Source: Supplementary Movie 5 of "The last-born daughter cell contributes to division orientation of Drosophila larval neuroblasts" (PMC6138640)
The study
The authors film neural stem cells (neuroblasts) in whole, cultured brains from early third-instar Drosophila larvae. They use laser ablation and genetics to look for cues that set the orientation of neuroblast division from one cell cycle to the next.

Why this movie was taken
It belongs to the ablation experiments. A two-photon laser (800 nm) targets the neuroblast's last-born daughter cell (ganglion mother cell, GMC); a red lightning symbol marks the ablation and arrows mark division axes. A companion movie shows a control ablation of a different neighbouring cell. Worniu-GAL4 drives PH::GFP, a plasma membrane marker, shown in greyscale in a single panel. The printed clock (hh:mm:ss) runs from -00:26:47 to 01:17:47; what time zero marks is not stated. The methods give stacks of 16 sections, 1.2 µm apart, every 210 s for ablation experiments, but the exact interval between frames of this file is unsure. Scale bar 5 µm.

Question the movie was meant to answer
How do the shape and division axis of the neuroblast compare before and after its last-born daughter cell is targeted?

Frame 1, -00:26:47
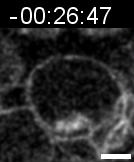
The large cell is a neuroblast, a neural stem cell roughly 15 µm across, outlined by PH::GFP, which binds phosphoinositides in the plasma membrane. Smaller labelled cells pack against one flank, probably its own progeny, since daughters inherit the marker. From other work, neuroblasts divide asymmetrically and repeatedly: an apical Par complex sets polarity, Pins and Mud align the spindle with it, and fate determinants such as Miranda and Prospero pass to the small basal daughter, the GMC. Successive divisions keep nearly the same axis, so GMCs accumulate on one side. An inherited apical centrosome is one known intrinsic cue. This experiment asks whether contact with the last-born GMC is another, by damaging that cell and comparing the next division axis with the previous one.

At present the neuroblast shows no cleavage furrow or elongation. It is rounded over its free surface but flattened where it meets its small neighbours, which fits a cell between divisions, although without a DNA or spindle marker the stage is uncertain. A bright, diffuse PH::GFP patch about 2 µm thick lies over a thin, dark compartment at that flattened side. This is probably a neuroblast–GMC contact carrying plasma membrane extensions: a companion movie from the same study shows such extensions there as an irregular bright patch. No ablation mark or division arrow appears yet, so this is the baseline.

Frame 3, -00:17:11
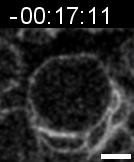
The neuroblast is becoming more nearly circular, and mitotic rounding is a plausible cause. Its width falls from about 16 to 13-14 µm, mostly after -00:23:17, and the side touching its small neighbours now bulges smoothly outward. In neuroblasts and other animal cells, cortical actomyosin tension and osmotic pressure round the cell on entering mitosis. PH::GFP shows only membrane, however, so chromosomes and spindle are unseen, and a shift in section plane, suggested by the changed neighbour outlines, could produce some of this.

The diffuse PH::GFP patch at the base has drawn down to a bright line about 1 µm thick between the neuroblast and a lens-shaped cell, whose dark interior is now deeper. Membrane extensions at this contact flattening as the cell rounds would do this, and in a companion movie from the same study the patch thins in the same way before division. The lens-shaped cell and those along the adjacent flank are probably GMCs or their progeny, but which was born last remains unknown. No furrow or ablation mark is present.

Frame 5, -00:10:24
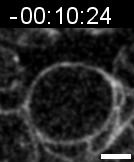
The neuroblast is now rounded on all sides, which strengthens the case for mitotic entry: a stiffening actomyosin cortex, with internal pressure pushing against it, would smooth the cell in this way. Its free surface loses its flattened top and corners first, by -00:13:41. The basal contact follows, changing by -00:10:24 from a nearly straight, bright band into a thin curve continuous with the rest of the outline. The cell is about 14 µm across with no furrow, so it has probably not reached anaphase, though the spindle is unseen.

PH::GFP evens out around the cell as this happens. The basal band loses roughly 40% of its peak signal while the free membrane brightens by about a quarter, so the two end nearly equal, although a small cell still lies beneath the base. Extensions at the old contact smoothing into the cortex would fit. In other work, neuroblast membrane features also move toward the apical pole in prophase (PMC8174105), which could add to the free-membrane signal. The neuroblast and its neighbours have shifted, however, so a different section plane could contribute. The flanking small cells remain attached, and no ablation mark has appeared.

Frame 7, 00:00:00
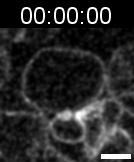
The neuroblast has probably just divided asymmetrically, budding a small GMC from its basal side. At -00:05:51 it was still round with no furrow. By 00:00:00 a complete, rounded cell about 5 µm across sits directly beneath it, and the neuroblast has shortened along that axis from about 13 to 10-11 µm while staying 13-14 µm wide. This supports the earlier inference of mitotic rounding and suggests time zero marks the end of this division, with a roughly apical-basal axis through both cells. Anaphase and furrow closure fall between frames, so a pre-existing cell brought into the section remains possible.

PH::GFP is redistributed at the same time. It is now concentrated in two bright patches where the neuroblast meets the small cell and its neighbour, while the free membrane loses about a third of its mitotic signal. In other work, neuroblast membrane features move basally toward the emerging furrow in anaphase (PMC8174105), so membrane gathered there, perhaps around the midbody, is a likely source. The neuroblast's flattened, dome-like shape fits a cortex relaxing on mitotic exit. No ablation mark is visible, so the presumed GMC appears untargeted so far.

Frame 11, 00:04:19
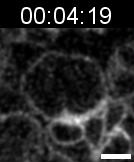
The neuroblast and its newborn daughter are probably finishing their separation and settling into a shared interface. The two PH::GFP patches, with a narrow dark gap between them at time zero, have become one continuous thick band by 00:04:19. That gap may have been the last opening or midbody region of a closing furrow, so my "end of division" at time zero was perhaps slightly early. The band stays far brighter than the free membrane and peaks into the neuroblast, which favours folded membrane left from cytokinesis over two simply apposed membranes.

The authors' axis arrow at time zero runs from the neuroblast into the small basal cell, supporting its identity as the last-born GMC and giving the reference for the next division. The neuroblast keeps its size, about 14 by 10-11 µm, but its basal side is fuller; the GMC remains intact, slightly flattened against it. The free membrane looks dimmer and grainier, possibly from focus or bleaching. No ablation is marked yet.

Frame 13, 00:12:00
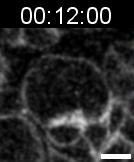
The newborn GMC is settling into a broad, flat contact with the neuroblast. It keeps its width of roughly 5-6 µm but shallows from about 4 to 3 µm, going from oval to lens-shaped with its flat face against the neuroblast. Falling cortical tension after mitosis, together with adhesion between the sisters, probably spreads the contact. The neuroblast stays about 14 by 10-11 µm.

The sisters are probably building membrane extensions at that contact. The PH::GFP band thickens to about 2.5 µm and bulges into the neuroblast, mostly by 00:07:49, while a thinner stretch now separates it from the flank membrane. Its total signal rises only about 10%, so this is mainly membrane already gathered at the furrow being reshaped, with little added. A higher-resolution companion movie from the same study shows a similar patch there resolving into extensions. Other work finds filopodial extensions at neuroblast–progeny contacts with three chemically different membrane markers (PMC8174105), so phosphoinositide enrichment alone is an unlikely cause. The arrangement resembles the patch over a thin compartment at the start, suggesting that it recurs between divisions. The GMC's outline remains continuous, and no ablation is marked.

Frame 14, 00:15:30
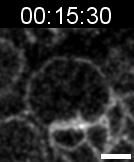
The newborn GMC is wedging itself more firmly among its sister and older neighbours, and still appears intact. It remains about 6 µm wide, but its depth recovers slightly to 3.5-4 µm and its outline changes from a shallow lens to a cell with an upright side and distinct corners, sharing a clearer wall with the adjacent small cell. Adhesion and packing between cells could produce this, although the surroundings have also shifted, so a slightly different section may contribute.

The PH::GFP-rich contact reorganises rather than continuing to grow: its broad bulge thins and flattens, leaving a narrow spike about 1 µm long pointing into the neuroblast and a bright spot at the corner where the three cells meet. The spike favours folds or a protrusion over uniform phosphoinositide enrichment. The spot could be gathered membrane or a midbody remnant, but neither can be identified with this marker.

The neuroblast keeps its smooth, domed interphase-like shape, with no furrow. With no ablation mark, the bright spot should not be read as laser damage.

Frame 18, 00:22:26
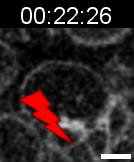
The newborn GMC, about 22 minutes after its birth, is now the laser target: the ablation symbol points into the cell that the earlier axis arrow identified as the last-born daughter. The GMC still has a dark interior and shows no obvious collapse or blebbing, so this is probably its state at the moment of targeting, with any response still to come. The neuroblast likewise shows no recoil or furrow and stays about 14 µm wide.

Before the mark, the GMC loses its corners and becomes rounder, so its PH::GFP-rich contact now arches into the neuroblast. The projections along that contact keep changing: by 00:19:00 the spike and bright spot have given way to a knob at the corner of the contact, and by 00:22:26 a blunt bump stands over its middle. This turnover within minutes fits membrane extensions between the sisters and gives no support to a fixed midbody remnant. A large neighbouring cell that comes into view over the free side suggests drift or a changed section, which could explain part of this.

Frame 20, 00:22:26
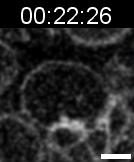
The system has not advanced: the clock still reads 00:22:26 and the same image returns without the ablation symbol, so no response to the laser can be read here.

The unobstructed view does confirm the state of the targeted GMC. It has a closed, rounded outline about 6 µm wide and 4-5 µm deep with a dark interior, and shows no blebs, collapse or filling with debris. Its PH::GFP-rich contact forms a continuous arch over the whole face toward the neuroblast, with the blunt bump, about 1 µm tall, rising from its middle. The neuroblast's side membrane, previously hidden by the symbol, is also continuous down to its basal corner.

Both sisters therefore look intact and in contact, which makes this a useful reference for the frames to come. Whether it was recorded just before or just after the laser exposure is not stated, and PH::GFP would not reveal internal damage that leaves the membrane whole.

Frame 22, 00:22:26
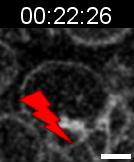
The neuroblast and its targeted GMC are unchanged: the clock still reads 00:22:26, and the same image returns with the ablation symbol flashed on again, so no time has passed for a response.

The symbol's tip again lies inside the GMC, on its basal side, roughly 3 µm from the PH::GFP-rich contact with the neuroblast. If it marks the true focus, the aim was to injure the daughter while sparing the shared membrane. Two-photon absorption is largely confined to the focal spot, which should help limit direct damage to the neuroblast, although the symbol may be only a pointer and heat or cavitation can spread. The visible parts of both cells show no rupture, blebbing or recoil. The useful test comes next: whether the GMC collapses or loses its contact, and whether the neuroblast stays healthy enough to round up and divide again.

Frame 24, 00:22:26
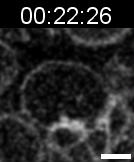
The neuroblast and its targeted GMC have not changed: the clock still reads 00:22:26, and the same image returns with the ablation symbol flashed off. No biological time has passed, so this says nothing yet about how either cell responds to the laser.

The GMC still has a dark interior beneath its PH::GFP-rich arch, and the neuroblast remains domed above it. One caution on my earlier description of a "closed" GMC outline: its wall away from the neuroblast is much fainter than the arch, so small breaks there could be missed. A dim wall here is not evidence of damage, because it precedes any recorded response. Loss of the arch, shrinkage of the GMC or filling of its dark interior in later time points would be more convincing signs of injury.

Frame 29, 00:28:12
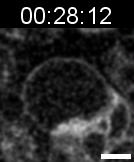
The targeted GMC is probably ruptured and leaking after the laser hit, while the neuroblast survives. By 00:25:09 its dark, rounded interior has narrowed to a sliver about 1 µm deep. By 00:28:12 that space is filled by diffuse grey signal beneath the contact, about four times brighter than the interior was before. Neighbouring small cells keep clear, dark interiors, which argues for local injury. In a companion movie from the same study, a last-born GMC fills with diffuse PH::GFP in the same way within 40 seconds of ablation, so haze is an expected sign of a damaged cell. The surrounding large cells also shift or lose their outlines, however, so drift or a different section could contribute.

The PH::GFP-rich contact does not disappear; it thickens to about 2.5-3 µm and joins the flank membrane in a continuous slope. Crumpled GMC membrane may add to the extensions already there, although an oblique interface would also broaden it.

The neuroblast remains about 14 µm wide and smoothly domed, with no blebs or furrow, but its basal face now slopes toward the flank cells and it reaches about 1 µm further basally on the opposite side. Loss of the GMC's support is a possible cause; in the companion movie the interface likewise gives way toward the ablated GMC by about 1 µm.

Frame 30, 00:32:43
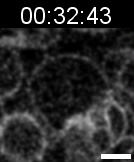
The neuroblast survives the ablation so far, while the damaged GMC probably persists as a leaky body instead of vanishing. Beneath the contact, a compartment about 4-5 µm wide is again capped by an arch of PH::GFP, but its interior is hazy grey, more than twice as bright as the neuroblast's interior and unlike the dark interiors of the small cells beside it. Crumpled internal membrane, or PH::GFP released into the cytoplasm as phosphoinositides are lost, could produce this. In another last-born GMC ablation from the same study, the damaged GMC also remains as a haze-filled body against the neuroblast for many minutes. A section grazing the cell's surface could also look grey, but is now the less likely explanation.

The thick PH::GFP contact shortens from about 9 to 5-6 µm, and its slope toward the flank resolves into separate walls around small cells. The neuroblast narrows from about 14 to 13 µm and reaches down beside the arch as a basal point, with no furrow or blebs. Large neighbours newly appearing on both sides indicate a changed section, so neither its reshaping nor its fainter outline is clearly a response.

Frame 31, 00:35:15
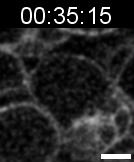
The neuroblast remains intact about 13 minutes after its GMC was targeted, and it shows no sign yet of entering its next division. It stays about 13 µm wide, domed on its free side and drawn to a basal point between the large neighbour and the GMC. That shape suggests a soft interphase cortex conforming to its surroundings.

The GMC site still holds hazy PH::GFP signal, while the small cell beside it keeps a dark interior. Persistence of this contrast across a changed view supports local damage over a grazing section, though the cell's death is not shown. The PH::GFP-rich contact persists as a slightly flatter, uneven band about 5 µm long, so membrane at the old sister interface outlasts the injury.

The large basal neighbour, possibly another neuroblast, widens from about 7 to at least 10 µm in under three minutes. Growth cannot plausibly explain this; the section now probably cuts nearer its equator, so the small flank cell's shortening is not clearly a response either.

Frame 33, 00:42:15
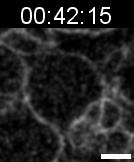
The neuroblast remains intact and apparently in interphase about 20 minutes after the ablation, but it has lengthened toward the damaged daughter's side. Its outline flattens along the free side and tapers basally between the large neighbour and its own small progeny. It is about 13 µm wide and now 14-14.5 µm from free side to basal tip, against about 11 µm at the moment of targeting, without rounding, blebs or furrow. It may be filling space the injured GMC no longer holds, or be squeezed by the large neighbour; a changed section could add to both.

The targeted GMC still shows as a hazy body, filled with PH::GFP signal through two further time points. That persistence strengthens the case for lasting damage over a grazing section, and it has not been visibly cleared. Its bright contact with the neuroblast shortens from about 5 to 3 µm and thins. The membrane extensions there may be flattening or being taken up, or the interface may now be cut more squarely.

Beside it, two dark-interior small cells with sharp walls appear against the neuroblast by 00:38:45 and stay there. They could be flank progeny moving into contact as the GMC yields space, but the large cells' outlines shift too, so a new section is at least as likely.

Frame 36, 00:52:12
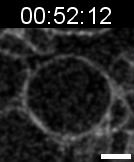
The neuroblast is now rounding up, probably entering its next mitosis about 30 minutes after its GMC was targeted, so damage to the daughter has not stopped the cycle. Its free side domes first, by 00:45:13, while the basal point persists. That point then retracts, and by 00:52:12 the cell is a nearly perfect circle about 14 µm across, without a furrow. The same order preceded the first division, consistent with a tensing cortex overcoming the shape imposed by neighbours; the spindle and its axis remain unseen.

The PH::GFP-rich contact thickens again slightly by 00:45:13, stretches along the base by 00:48:42, then thins into the smooth outline, leaving a few bright spots. Its repeated loss during rounding fits membrane extensions being smoothed into the cortex at mitotic entry, though section changes may contribute. Hazy signal persists beneath it, probably the damaged GMC, while the smaller of the two dark-interior cells beside it is squeezed nearly shut.

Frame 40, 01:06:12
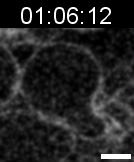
The neuroblast is now dividing again, budding a small daughter about 66 minutes after the previous division, which confirms that it was entering mitosis and that losing its GMC's integrity does not block asymmetric division. It holds a round shape about 14 µm across through 01:02:42 while its free membrane brightens, as it did before the first division. Then within one 3.5-minute step it pushes out a basal lobe 4-5 µm wide, open to the main body through a broad neck, and the free membrane dims again. In fly neuroblasts, myosin clears from the apical and then the basal cortex, and a basally shifted furrow pinches off a small cell (PMC5680339). The flank side of the neck indents sharply while the opposite side barely curves, so ingression is uneven or neighbours constrain it.

The bud points obliquely toward the flank progeny, perhaps 30-35° from the first division's axis as seen in this plane. That suggests a changed axis, but tissue rotation or drift could contribute, since neighbours shift too. The damaged GMC's haze stays clear until 00:55:42, fades from 00:59:12, and is hard to distinguish by the time of budding; the bud may be displacing it.

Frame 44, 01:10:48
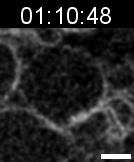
The neuroblast appears to have closed off its second daughter. The broad neck open at 01:06:12 is crossed by 01:10:48 by a PH::GFP-rich band about 7 µm long and up to 1.5 µm thick, with the new GMC's dark interior beneath it. Actomyosin ring constriction probably sealed the neck, though PH::GFP cannot show the ring or final abscission. The band's rapid return at a new sister interface supports membrane gathered during cytokinesis as its initial source, with extensions then forming from it.

The authors' axis arrow at 01:06:12 points through the neck into the bud, confirming the oblique direction, and the new interface lies roughly across it. The arrow for this division is turned about 38° from the first in this plane, although tissue rotation and depth remain uncorrected and one cell cannot establish cause.

The neuroblast loses its circular outline, wedging basally between its daughter and the large neighbour, as a cortex softening on mitotic exit would allow. Its free membrane is dim and broken, possibly from a shifted section, since neighbours also change.

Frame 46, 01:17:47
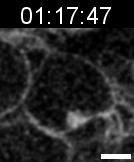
The neuroblast and its second GMC are settling into a post-mitotic contact much as the first pair did. PH::GFP gathers from a flat band at the new interface into a compact patch about 3 µm across, formed mostly by 01:14:17, that bulges into the neuroblast while the interface thins on either side. A similar bulge formed 8-12 minutes after the first division, before any ablation, so it looks like a normal feature of cell-cycle exit and not an injury response. Plasma membrane extensions rising from the sister interface are the likely structure: an undisturbed neuroblast in a companion movie builds the same kind of patch 7-14 minutes after division.

The GMC spreads into a shallow, dark-interior lens against the neuroblast. The neuroblast's free membrane is continuous again, so its earlier broken look was probably optical, not damage.

The interface stays tilted about 25-30°, so the oblique placement persists after division. This fits an altered axis following GMC damage, but rotation and neighbour movement are uncorrected, and the comparison with control ablations must carry the causal claim.

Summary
A neuroblast renews itself by dividing asymmetrically, rounding at mitosis, pinching off a small basal GMC, then softening against its neighbours. Here it changed from a flattened cell about 16 µm wide (-00:26:47) to a round one of 14 µm (-00:10:24), and by 00:00:00 a daughter about 5 µm across lay beneath it. That GMC spread into a lens against a PH::GFP-rich contact, probably membrane extensions (00:12:00), and was targeted at 00:22:26. Its dark interior then filled with a hazy signal, clear from 00:28:12 to 00:55:42, probably marking lasting damage, though death was not shown. The neuroblast survived without blebbing, lengthened basally into a tapered shape (00:42:15), and rounded again by 00:52:12. It budded a second small daughter at 01:06:12, about 66 minutes after the first division, and the new interface was closed by 01:10:48. PH::GFP gathered there into a compact patch by 01:17:47. PH::GFP shows membrane only, so spindle, polarity and fate determinants remain unseen.

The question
The movie answers this partly. Shape is clearer: the neuroblast was round before both divisions (-00:10:24 and 00:52:12, both about 14 µm), so mitotic rounding survived GMC targeting. Its interphase shape changed from about 14 µm wide and 11 µm deep (00:22:26) to about 13 by 14 µm with a basal point (00:42:15), but changing sections and an encroaching neighbour could explain that. The axis turns about 38° toward the flank progeny between the arrows at 00:00:00 and 01:06:12, with the tilted interface at 01:17:47 in agreement. The companion control ablation turns only about 4°, which is consistent with the last-born GMC helping to orient division. However, a second control from the same study turns more than 100°, and another GMC ablation about 70°. With the angle seen in one plane and tissue rotation uncorrected, single cells cannot establish cause.

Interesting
First, the PH::GFP-rich extensions at the daughter contact recur with the cell cycle: present at -00:26:47, lost on rounding, and rebuilt after both divisions. About 27 minutes before the first division the bright patch covered roughly 9 µm²; at the same lead before the second (00:38:45) only about 2 µm² remained, before rounding began. GMC damage may therefore shrink the extensions early. Confidence is high for the recurrence and low for the early loss, since the section changed; following Cindr::GFP, which marks these extensions in the same study, in 3D after GMC and control ablations would test it.

Second, the targeted GMC persists as a hazy body for at least 27 minutes before fading. Damaged cells may linger and still touch the neuroblast, so ablation may not remove contact cues at once. Confidence is moderate, helped by a similar hazy GMC in another ablation from the study; a dye for membrane rupture, a caspase reporter and a glial marker would test death and engulfment.

Third, the second bud's neck indents mainly on the flank side (01:06:12), while a large neighbour presses the opposite side. Packing might bias furrowing or the axis. Confidence is low; imaging myosin and spindle in 3D, with and without ablating that neighbour, would test it.

